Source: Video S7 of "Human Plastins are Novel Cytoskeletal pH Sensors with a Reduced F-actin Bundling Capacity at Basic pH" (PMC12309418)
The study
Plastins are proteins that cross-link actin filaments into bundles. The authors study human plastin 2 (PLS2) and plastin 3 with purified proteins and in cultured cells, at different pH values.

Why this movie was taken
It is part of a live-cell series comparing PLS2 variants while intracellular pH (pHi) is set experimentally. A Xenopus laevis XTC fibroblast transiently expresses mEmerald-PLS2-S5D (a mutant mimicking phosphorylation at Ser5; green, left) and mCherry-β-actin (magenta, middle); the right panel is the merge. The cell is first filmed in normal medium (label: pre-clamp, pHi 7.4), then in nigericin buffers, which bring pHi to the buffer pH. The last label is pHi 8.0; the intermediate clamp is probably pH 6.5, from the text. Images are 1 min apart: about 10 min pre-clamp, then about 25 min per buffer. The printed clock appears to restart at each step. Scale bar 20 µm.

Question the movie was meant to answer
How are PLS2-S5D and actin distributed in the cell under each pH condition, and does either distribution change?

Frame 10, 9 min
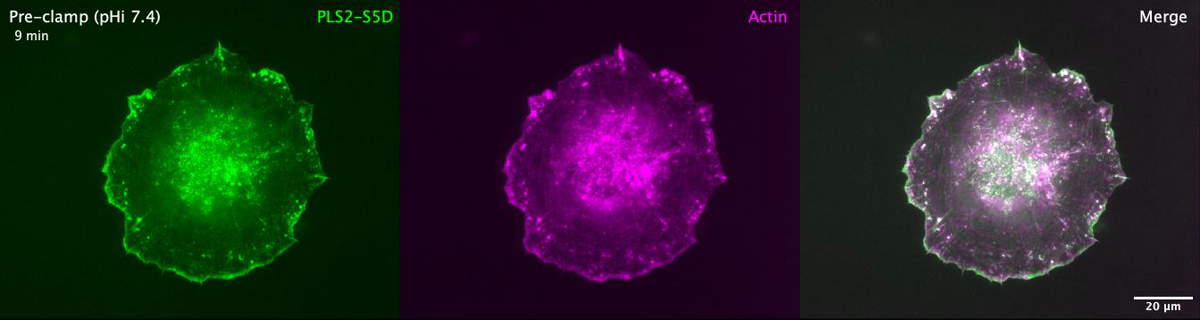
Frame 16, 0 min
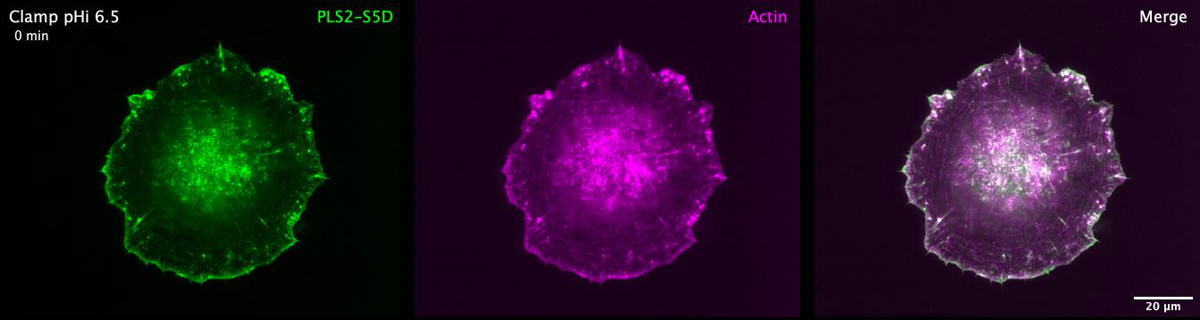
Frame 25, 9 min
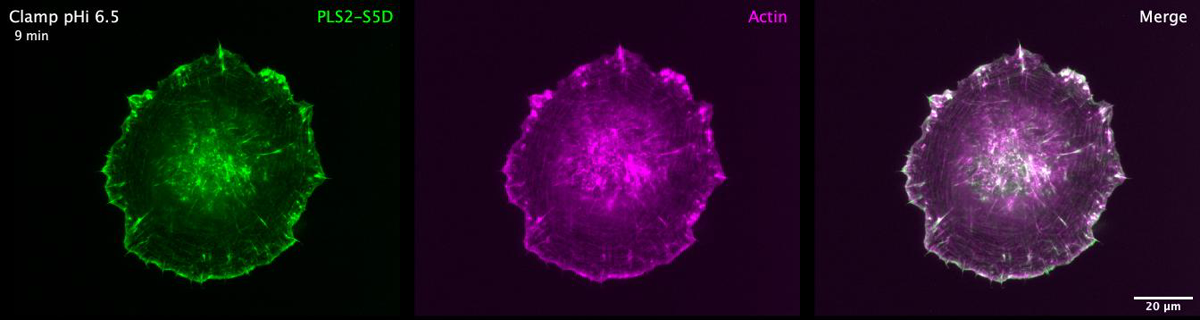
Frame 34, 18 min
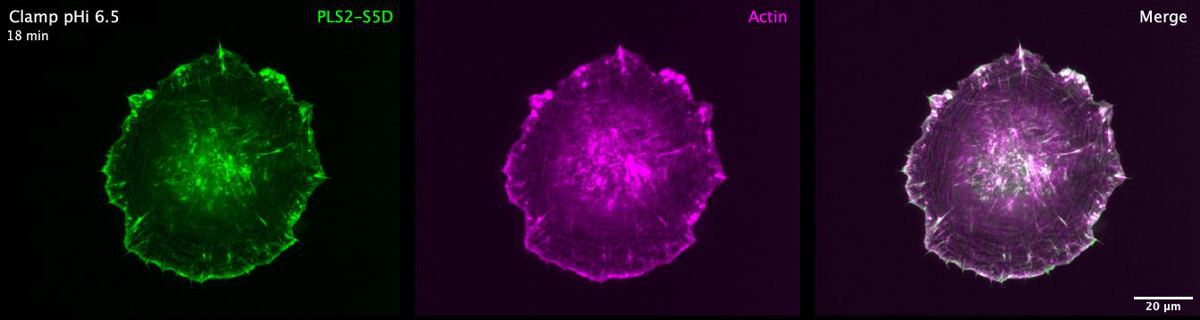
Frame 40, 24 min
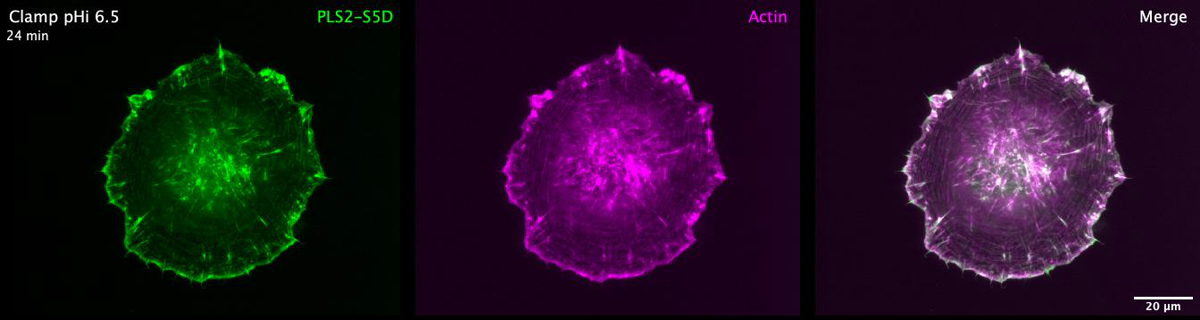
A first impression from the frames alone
Near-complete arrest of edge movement and actin flow at pHi 6.5, preserving structures that were transient at pHi 7.4. At pHi 7.4 puncta vanish, clusters disperse and re-form, the fibre toward the right margin comes and goes, and the edge shifts by a micrometre or two. Through the acid clamp the outline, spikes and arcs stay in place, and the upper lobes that filled only late in the baseline and the formerly transient fibre both persist (seen). Some process that normally renews actin has stopped. Less cofilin-driven disassembly is plausible from established pH sensitivity, but lower myosin activity, stronger plastin cross-linking, high-K+ depolarisation or ATP loss under nigericin fit equally well. If tighter cross-linking contributes, plastin would help cause the arrest as well as report it.

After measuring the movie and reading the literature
Acid clamp freezes cell edge; alkaline brings inward creep
In all four fibroblasts filmed (one per plastin version) the broad cell edge and actin network almost stop moving in an acidic ionophore solution, and when the pH is then raised to 8.0 the broad edge still does not advance but creeps slowly inward in three of the four, with the cause untested because no neutral-pH ionophore control was filmed.

A spread XTC fibroblast in normal medium keeps remaking its rim: puncta come and go and the edge advances. In nigericin buffer at pH 6.5 this almost stops. In the main movie the nine-minute correlation of rim actin texture rises from 0.52 to 0.97, later 0.99, and edge displacement falls from 0.65 to 0.055 um per nine minutes. Actin displacement inside the edge is about 0.002 um/min late in acid, where a synthetic control recovered a 0.05 movement. Drift and repeated frames are excluded. The observation is real, although its onset is unfilmed, the cell centre still rearranges early, and the pre-clamp flow estimate differs between channels.

The edge arrest occurs in 4 of 4 cells: 26 of 54 sectors advance before the clamp and 0 of 54 in either acid window. Texture slows unevenly, 3- to 23-fold at first and 11- to 100-fold later. Plastin is an unlikely cause: the mostly diffuse H207Y also stops, and H207K, which coats actin, is mobile at pH 7.4. That is one cell per construct.

The deciding control, nigericin at neutral pH, was not filmed, so acid and buffer cannot be separated directly. The pH 8.0 step is the only internal test. If acid alone held the cell still, motion should return. Broad-edge advance does not: 0 of 54 sectors. Thin spikes in S8 do seem to lengthen, so the claim covers the broad edge only. Inward motion does appear, clearly in S8 (0.13 um/min) and S7 (0.03), weakly in S6 (0.015), and within noise in S9. In S7 it is fastest 12-16 um inside the edge, as network flow would be; in S6 and S8 the edge is fastest, so retraction or shrinkage is equally good there. S8 was already drifting slightly before the switch.

I infer two components: protrusion, lost to the glucose-free, high-potassium clamp or to lasting acid damage, and an inward movement that depends on pH. Myosin, ATP, volume and adhesion were not measured.

The paper calls actin only marginally affected. Its Figure S5 kymographs display straight streaks at pH 6.5 and sloping ones at 8.0 for S5D and H207K, without comment. Ionophore- and acid-dependent loss of motion is known in yeast and Dictyostelium, so this is a new case of a known kind. Clamps at 7.4, and at 8.0 first, would decide.

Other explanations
1. Acid pH alone stops turnover (cofilin, CDC42, FAK, talin). For: pH sensitivities reviewed in the paper; inward motion returns at pH 8.0. Against: broad-edge advance stays absent for 25 min at pH 8.0 in 4 of 4 cells. Irreversible acid effect not excluded. 25% as sole cause.
2. Buffer alone: ATP fall, high K+, no Ca2+ (no glucose or serum). For: common to both clamps. Against: inward motion appears when only pH changes, 3 of 4 cells. 15% as sole cause; 50% as main cause of lost protrusion. Untested.
3. Plastin cross-linking causes the arrest. Against: the mostly diffuse H207Y cell (S9) also stops, 0/13 sectors and acid actin flow <=0.003 um/min; the strongly decorating H207K cell (S8) moves freely pre-clamp; in S7 green contrast falls 0.384 to 0.270 across the exchange while actin changes little (0.292 to 0.270) and advance does not return. For: S9 texture slowed only about 3-fold at first, but so did H207K. n = 1 cell each; endogenous plastin untested. 5% as main cause.
4. Acid gelation of cytoplasm. For: shown in yeast and Dictyostelium. Against: plastin redistributes and central actin rearranges. 10%.
5. Osmotic shrinkage or weakened adhesion drives the pH 8.0 retraction. For: edge-fastest profiles in S6 and S8, decaying speed. Against: S7 profile only. 40% for the inward motion.
6. Imaging artefact: <2% for the arrest (control in 19); for S9 flow at pH 8.0 noise is likely.

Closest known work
Nearest opened: PMC4850707 (passages). DNP clamps in yeast, fission yeast and Dictyostelium: particle mobility drops strongly at acid pH, and DNP lowers it somewhat even at pH 7. Same: ionophore plus acid reduces motion. Differs: tracer particles, no actin flow or edges. Left as new: broad-edge advance absent at both clamp pH values while inward motion depends on pH, in 3 of 4 fibroblasts. 
PMC12309418 (source, opened): same movies, analyses plastin localisation, not motility. 
PMC8635511 (opened at passages): azide, DNP, 2-deoxyglucose or weak acids give actin-cofilin rods in Dictyostelium. Same: energy and pH stress alter actin. Differs: no flow measurement; no rods evident here by eye. 
PMC9796540 (abstract only): ATP depletion, acidification and actin foci in pollen tubes. 
PMC2654150 (abstract only): AIP1/cofilin turnover in lamellipodia, no pH in the abstract. 
From memory and not openable, so untested: submembranous pH and ruffling (PMC2828922), cofilin as pH sensor (PMC2568022), talin (PMC2543875). These could hold the missing control or the result itself.

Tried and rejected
The threshold edge radius gave outliers in pre-clamp S6, S8 and S9, and in S9 an outward creep in acid (35.7 to 37.9 um). I judge that a threshold artefact as the dim rim brightened, because sector cross-correlation shows 0 of 13 advancing, but the two measures disagree. Plain frame differences are confounded by display scale. The depth profile was meant to exclude shrinkage; it does so in S7 only and not in S6, S8 or S9. A claim that flow returns to its pre-clamp rate was dropped because channels and lags disagree on the pre-clamp rate. S9 also changes more across the acid-to-alkaline gap than the others (best-shift 0.87, 0.71, 0.72), unexplained. Three likely prior papers could not be read.

